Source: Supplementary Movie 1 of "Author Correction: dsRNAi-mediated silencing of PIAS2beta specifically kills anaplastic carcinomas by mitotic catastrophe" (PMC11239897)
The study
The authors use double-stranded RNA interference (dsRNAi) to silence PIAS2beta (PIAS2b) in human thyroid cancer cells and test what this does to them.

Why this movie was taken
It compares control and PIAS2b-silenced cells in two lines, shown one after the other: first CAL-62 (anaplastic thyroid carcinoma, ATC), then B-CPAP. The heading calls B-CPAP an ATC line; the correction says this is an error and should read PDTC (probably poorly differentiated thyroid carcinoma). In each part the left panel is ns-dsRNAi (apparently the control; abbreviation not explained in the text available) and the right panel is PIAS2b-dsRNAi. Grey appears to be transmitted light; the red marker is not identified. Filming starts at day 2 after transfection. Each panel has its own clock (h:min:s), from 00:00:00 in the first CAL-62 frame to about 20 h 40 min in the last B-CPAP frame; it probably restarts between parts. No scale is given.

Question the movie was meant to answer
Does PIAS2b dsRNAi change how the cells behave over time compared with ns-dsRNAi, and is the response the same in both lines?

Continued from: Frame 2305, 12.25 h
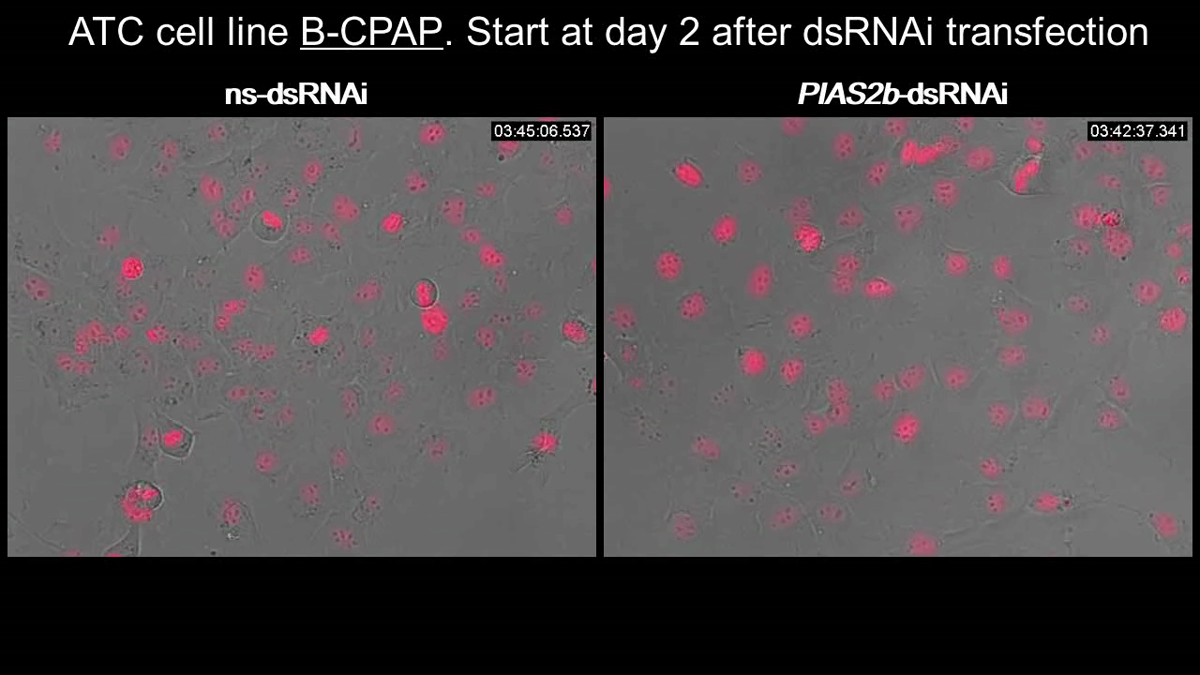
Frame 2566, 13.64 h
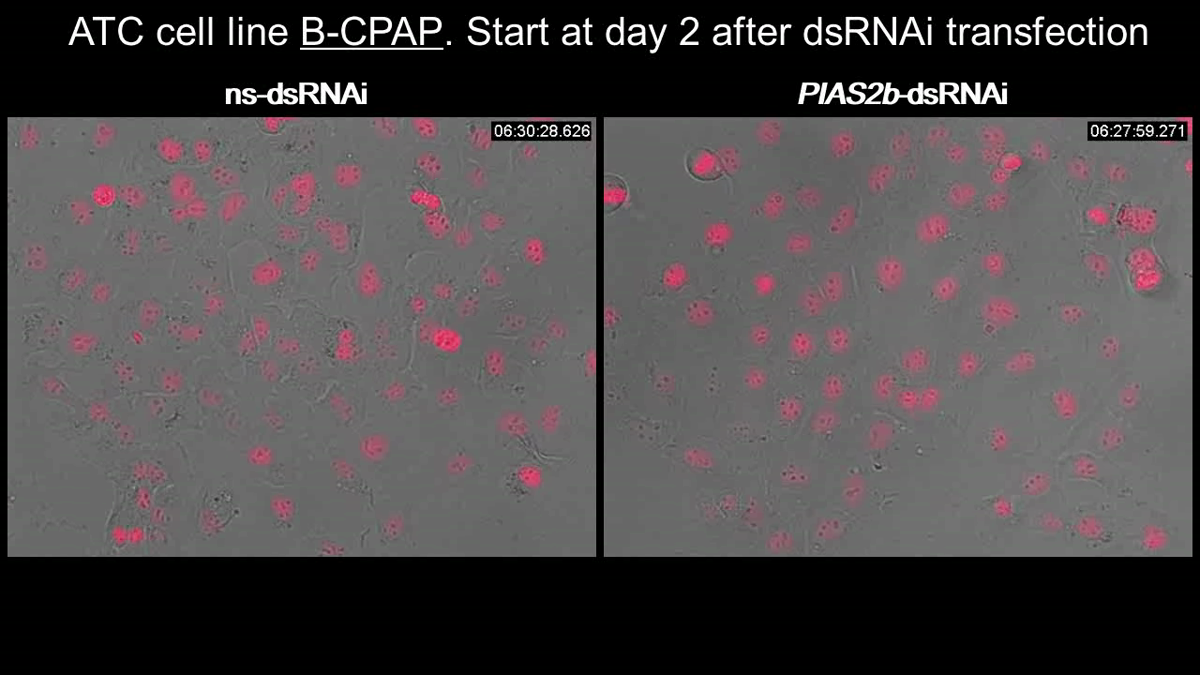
PIAS2b-silenced B-CPAP cells are still running mitosis through to respreading, without the growing number of compact, persistently round bodies seen in CAL-62. One silenced cell shows separated chromatin masses at 4 h 14 min, pulls into two joined daughters by 4 h 46 min, and they flatten within the next hour. Another gives two adjoining daughters at 5 h 37 min, and nucleoli-like dark spots return to their nuclei by 6 h 28 min, so chromatin decondenses normally. Near the lower edge, a cell with long processes also divides. Two newly rounded cells, one with a plate-like bar, show that mitotic entry continues.

Not every silenced cell behaves so cleanly. Near the upper border, a large cell stays round around a bulky granular mass from about 4 h 16 to 5 h 33 min, splits into two lumps by 5 h 40 min, and these draw together again by 6 h 08 min, as in slow or incomplete division, though overlap is possible. The lumpy silenced cell shrinks by about 5 h 12 min; then flat nuclei and specks occupy its place, so respreading or death remains possible. The earlier corpse-like granule persists on a large nucleus.

Controls divide too. Their multilobed mass resolves into several smaller bodies, and another large round cell becomes lobed by 6 h 05 min. Probable polyploidy or multipolar division therefore occurs without silencing. Slow depletion could still delay a response.

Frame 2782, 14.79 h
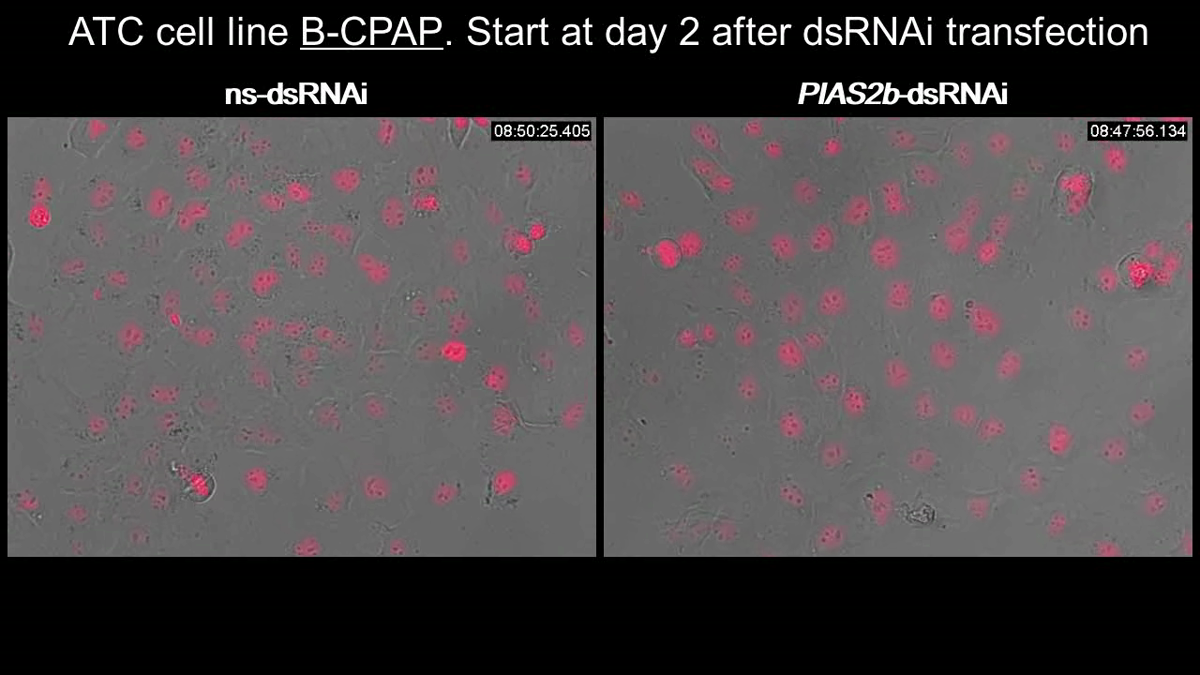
PIAS2b-silenced B-CPAP cells are still dividing, but giant cells among them are dividing abnormally. At the edge of the field, a large rounded cell with a lobed chromatin mass condenses into bright clumps by 7 h 00 min. By 8 h 03 min several small marker-positive bodies occupy its place, and they then soften. Multipolar mitosis of a probably polyploid cell fits better than death, as extra centrosomes could pull chromosomes more than two ways, though overlapping neighbours are possible. The big granular neighbour then rounds and condenses.

Ordinary mitosis continues: several silenced cells divide and flatten, one going from plate to two small daughters between 8 h 03 min and 8 h 29 min. Another stays round for most of the interval, suggesting mitotic delay. In a third, two separated masses give way to a lobed, contracted cell, perhaps from failed cytokinesis or overlap.

Controls divide too, and one lobed control nucleus stays bright throughout, so abnormality alone is not specific to silencing. No CAL-62-like death wave appears; one dark, granular clump in the silenced field is probably a corpse that drifted in.

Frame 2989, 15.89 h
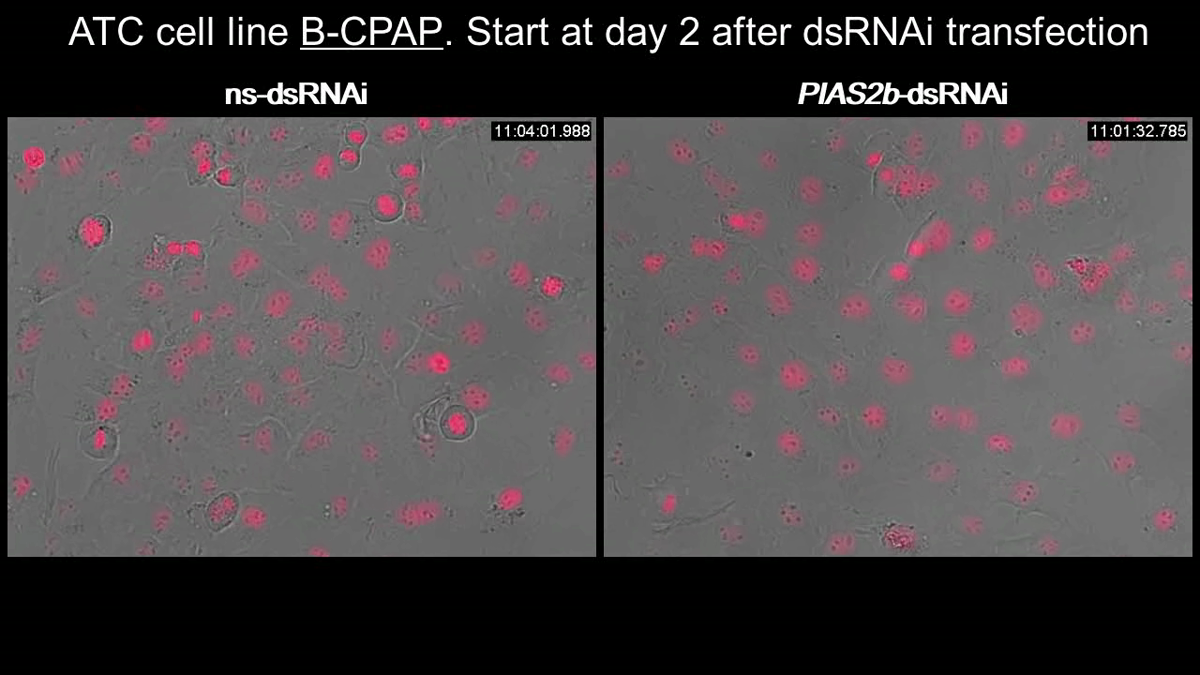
PIAS2b-silenced B-CPAP cells still divide, but the controls now enter mitosis in greater numbers. Beside the silenced cells' upper nuclear cluster, one cell holds compact chromatin at about 10 h 42 min and gives way to two small bodies by 11 h 02 min; another, just below, also yields two probable daughters. The silenced cell that had stayed round divides at about 9 h 05 min, more than two hours after it rounded. Its neighbour then rounds and divides in turn, leaving four small marker-positive bodies by 9 h 58 min, some of which later flatten. Delay thus ended in division, not death.

The two silenced giants do not collapse. Their condensed masses loosen into groups of nuclei with nucleolus-like spots, consistent with multipolar division or mitotic exit without clean separation. One still carries dark granules, perhaps the old corpse-like granule stuck to it, so later death is only possible.

Controls finish with many rounded cells, including large ones, so fewer silenced mitoses could mean slower cycling or chance synchrony. Control mitosis can fail too: one large cell pinches in two at about 9 h 25 min, but its halves share one outline again by 10 h 37 min. The granular silenced clump drifts against a flat nucleus and lies over it by about 10 h 20 min, so debris on a living cell fits well.

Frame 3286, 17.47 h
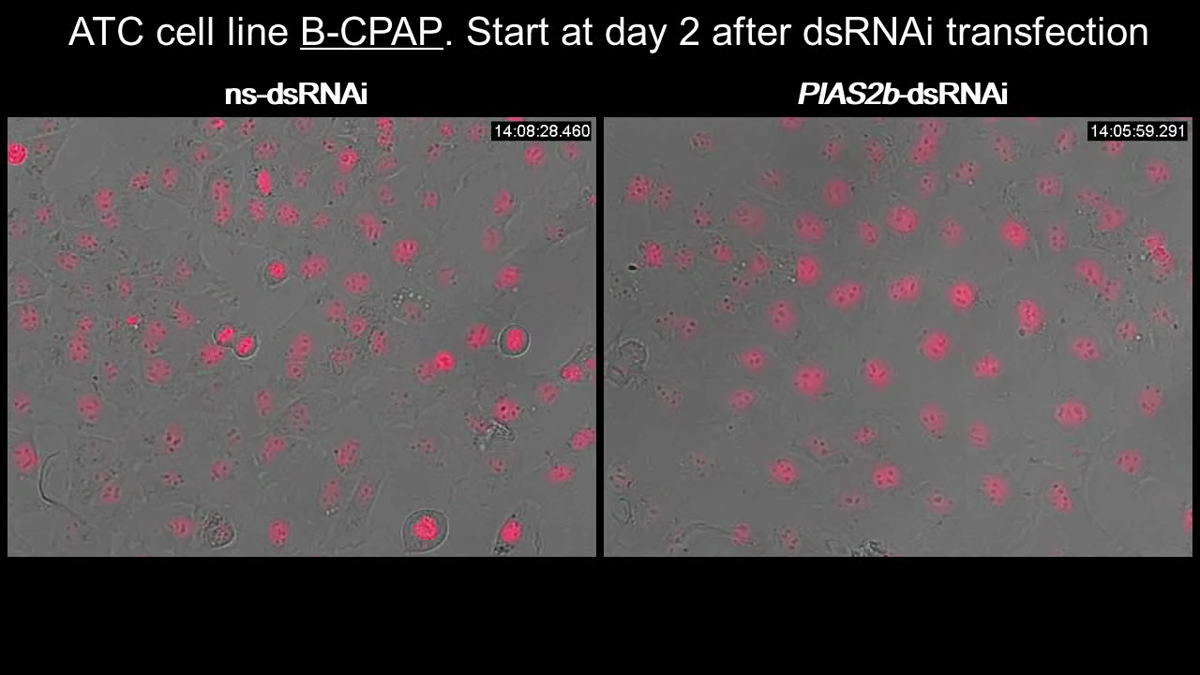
PIAS2b-silenced B-CPAP cells have nearly stopped entering mitosis, yet they are not dying in numbers. The bright pair in the spindle-shaped cell at 11 h 01 min resolves into flatter nuclei, and from about 12 h 05 min nearly all nuclei are broad, with nucleolus-like dark spots and no clear plates. Some divisions could fall between frames, but a lull of about two hours makes slower cycling or interphase arrest more likely than before. Chance synchrony remains possible.

Controls keep dividing. A large round cell with condensed chromatin at 13 h 43 min is replaced by two adjoining round daughters by 14 h 08 min, while others newly round up. Because the control layer is at least as crowded, contact inhibition poorly explains the silenced lull.

The silenced granular mass near the edge loosens into a multilobed cluster, fitting a damaged or multinucleate living cell better than simple debris. A round, nearly marker-free body appears at the opposite edge, perhaps a drifting corpse, but CAL-62-like corpse clusters are absent.

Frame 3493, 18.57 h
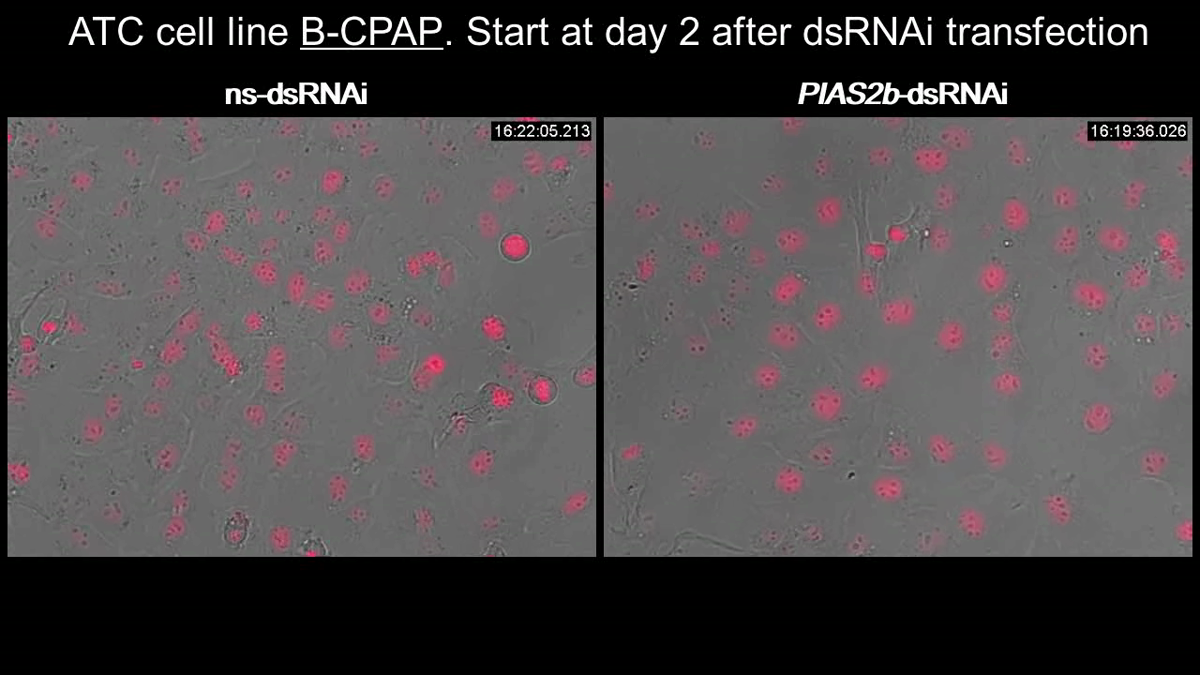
PIAS2b-silenced B-CPAP cells can still enter and finish mitosis, so the lull I read as possible interphase arrest was not a complete block. One flat cell with nucleolus-like spots at 14 h 06 min has contracted around compact chromatin by 14 h 31 min, and by 14 h 51 min it is two small, blebbing cells. They respread over the next hour, and by 16 h 20 min their chromatin has decondensed into two nuclei smaller than many neighbours', as expected after halving the DNA. A second cell, condensed at 16 h 01 min, gives two daughters by 16 h 20 min, with taut strands that are probably retraction fibres.

Controls still divide more often. The large round control cell yields a cluster of small bodies by 14 h 53 min, and another rounded at 15 h 18 min becomes a pair by 15 h 38 min. Fewer mitoses with intact execution suggest slower cycling, partial knockdown or chance synchrony. The marker-free round body is gone by 14 h 31 min, supporting a drifting corpse.

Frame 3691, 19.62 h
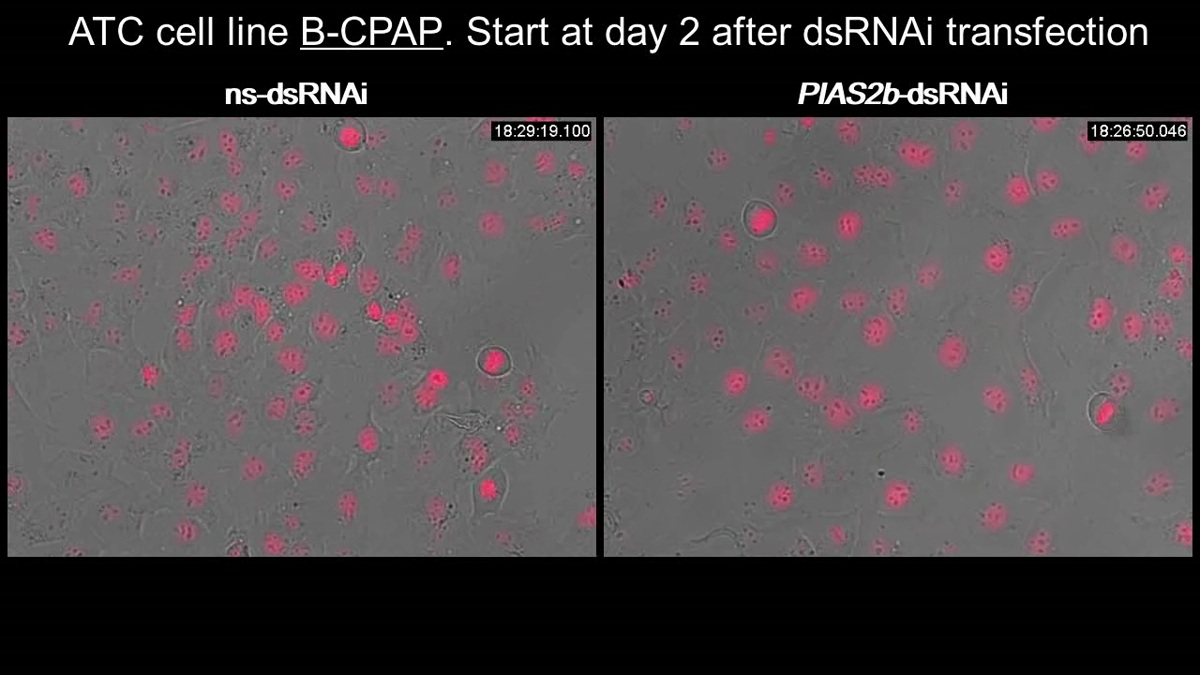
PIAS2b-silenced B-CPAP cells are re-entering mitosis, which weakens a stable interphase arrest and leaves chance synchrony or slower cycling as better explanations for the earlier lull. The daughters born before 14 h 51 min keep their nucleolus-like spots. The later pair, still condensed at 16 h 20 min, flattens by 17 h 04 min and regains such spots, so mitotic exit is intact. In the pale, flat part of the field, another silenced cell has condensed chromatin at 16 h 26 min, two separated masses by 16 h 39 min and two small nuclei by 16 h 51 min. Three more silenced cells then condense: one begins contracting by 17 h 23 min and is round but undivided at 18 h 27 min; one near the upper border is replaced by small bodies, probably daughters; and one goes from clumped chromatin to a plate-like bar in about 20 min.

Controls still divide more often. One rounded by 16 h 47 min divides only by about 18 h 10 min, and another stays round from 17 h 25 min or earlier to the end. An hour-long mitosis is therefore not specific to silencing. No silenced cell visibly collapses into a persistent corpse, so B-CPAP remains less sensitive than CAL-62 here.

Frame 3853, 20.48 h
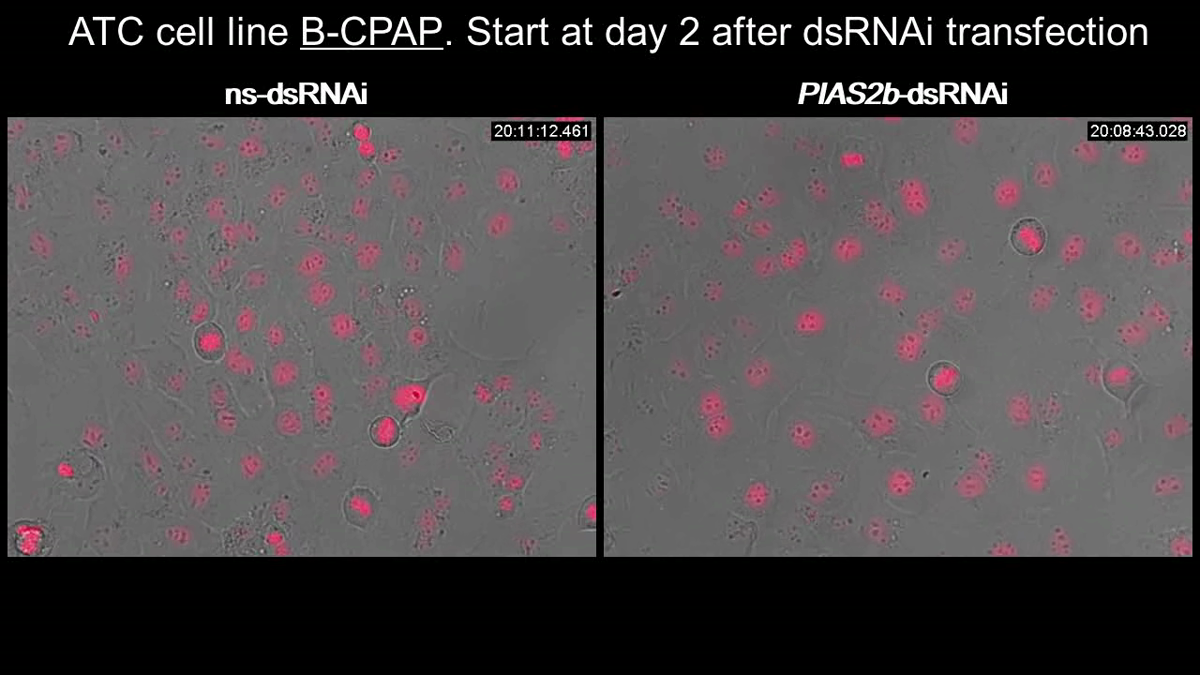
PIAS2b-silenced B-CPAP cells are entering mitosis in a late cluster and completing it, so the earlier lull now looks more like loose synchrony or slow cycling than lasting arrest. The silenced cell with a plate-like bar at 18 h 27 min has two daughters by 18 h 33 min. The one that began contracting by 17 h 23 min is still round at 19 h 05 min but is two daughters by 19 h 18 min, and their nuclei then flatten. Its neighbour is quicker: it contracts at 18 h 46 min, holds a metaphase plate by 19 h 05 min and has divided by 19 h 37 min. A spindle checkpoint waiting on unattached chromosomes could explain the slower cell, but the delay ends in division, not death.

By 20 h 09 min, three more silenced cells have rounded or are rounding, and another has bar-like chromatin; their outcomes are unseen.

Controls also finish divisions, yet one stays round and undivided from 18 h 48 min to 20 h 11 min, and a large one holds clumped chromatin. Slow or abnormal mitosis is therefore not specific to silencing, and B-CPAP still shows no CAL-62-like wave of death.

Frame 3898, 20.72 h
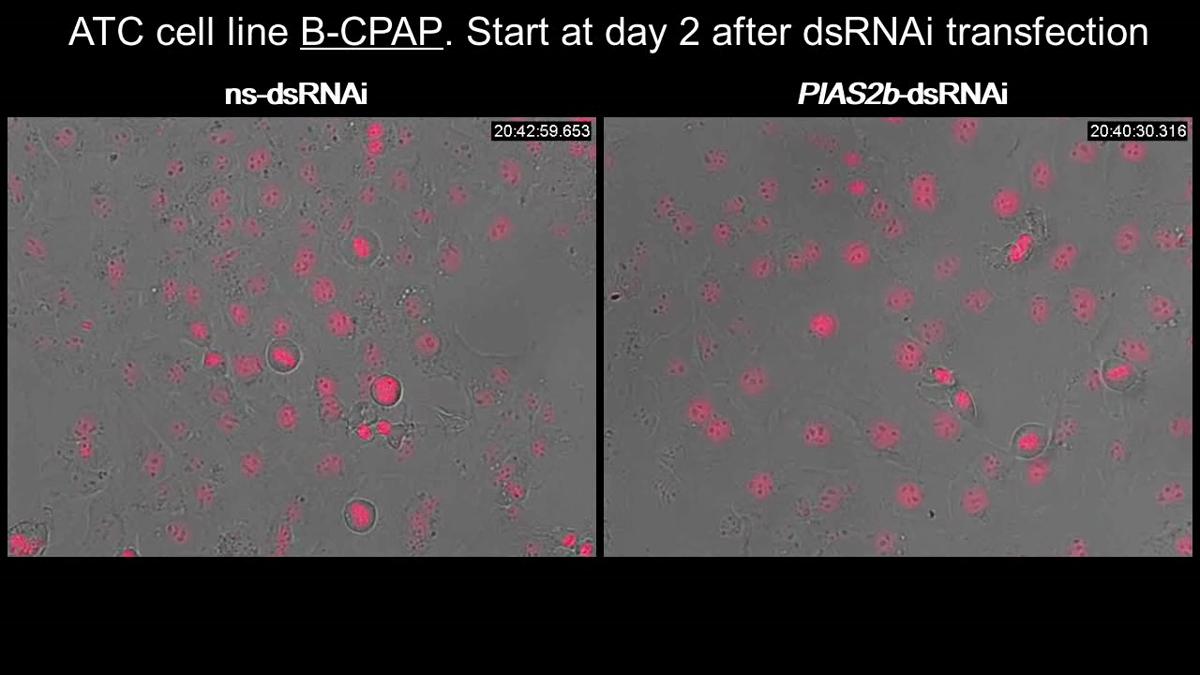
PIAS2b-silenced B-CPAP cells finish the late mitoses whose outcomes were unknown. The central round cell is still undivided at 20 h 15 min, splits into two daughters by 20 h 21 min, and these flatten and elongate by 20 h 40 min. The cell with bar-like chromatin near the upper border gives two small bodies by 20 h 34 min, so its plate was probably metaphase. A third shows two chromatin masses among ragged, spreading membrane at 20 h 34 min; six minutes later they lie almost touching, so incomplete cytokinesis is possible, as is simple daughter movement. Two other cells are rounded with compact chromatin, so entry continues.

Controls divide similarly: one pair forms by 20 h 17 min, another by 20 h 36 min, and new cells round up.

Silenced B-CPAP cells complete most followed divisions, yet their field has not become more crowded: about 70 nuclei can be counted now, as at 4 h, after a modest peak near 75, whereas the control field rose from about 80 to over 90. Slower division, some loss, or cells leaving the field could explain this plateau. Silenced CAL-62 cells, by contrast, died in numbers. The difference could reflect PIAS2b dependence, knockdown efficiency or timing, and the movie cannot separate these.

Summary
Thyroid cancer cells stay spread in interphase, round up and condense chromatin for mitosis, then divide and respread. PIAS2b is a SUMO E3 ligase form; in other systems SUMOylation helps control mitotic chromosome structure, kinetochores and cytokinesis (PMC2265688). Times here are panel clocks.

CAL-62 control cells divided repeatedly and formed a nearly continuous layer by about 18 h, with mitoses still visible near 31 h. Two silenced CAL-62 cells collapsed from the spread state within the first 80 min, and from about 8 to 16 h compact, brightly marked bodies roughly doubled, most never respreading. Some silenced divisions succeeded, as at 5 h 52 min. Others went wrong: one pair of daughters rejoined by about 13 h 25 min, and the resulting cell probably died near 17 h; both daughters of a division at 20 h 09 min collapsed by 21 h 49 min. Survivors kept crawling on bare substrate, and losses outpaced replacement.

In B-CPAP, silenced cells divided early, showed almost no mitoses from about 12 to 14 h, then resumed, with a late cluster around 18–20 h 40 min. Most followed divisions finished and daughters respread. Corpse-like bodies were rare, but nuclear number levelled off near 70 while control numbers rose.

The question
The movie answers partly. In CAL-62 the difference is clear: by 18 h 18 min (5.84 h frame), control cells cover the substrate while silenced cells are sparse among persistent, compact bodies, although both fields began with largely attached cells (0.00 h). Death with insufficient replacement fits better than complete mitotic block. In B-CPAP the response is not the same: silenced cells still divide around 3 h 30 min and 20 h 34 min (just before the 12.25 and 20.72 h frames), with a lull near 14 h (17.47 h) but few deaths. Between about 4 and 20 h, countable nuclei stayed near 70 in the silenced field and rose from about 80 to over 90 in control, which suggests slower growth. Failed cytokinesis and prolonged rounding also occurred in controls. One field per condition, unknown knockdown and no later time points leave dependence, efficiency and delay unresolved.

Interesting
1. Between the start and about 16 h, the nuclear marker fades by about half in CAL-62 control cells but by about a quarter in the silenced field (0.00 versus 5.26 h). Dilution by division could make it a division counter; bleaching, or dying cells included among the bright nuclei, could also contribute. Low confidence. Track intensity through lineages, with non-dividing cells imaged identically.

2. Silenced CAL-62 cells die by several routes: straight from the spread state, as paired daughters about an hour after dividing, probably after failed cytokinesis, and as an undivided giant whose marker drains away after about 18 h. Damage passed through mitosis, as in mitotic catastrophe (PMC8998610), could link some of these, but the first deaths showed no preceding division. Moderate confidence in the behaviours, low in the cause. Combine a cyclin B1 reporter, caspase sensor and knockdown-resistant PIAS2b rescue.

3. Silenced B-CPAP mitoses pause, then cluster, and two cells take about two hours from contraction to division. This could reflect slower cycling, loose synchrony or a checkpoint delay, though controls also show slow mitoses. Low confidence. Follow many fields with FUCCI reporters and tubulin, measuring PIAS2b knockdown in parallel.

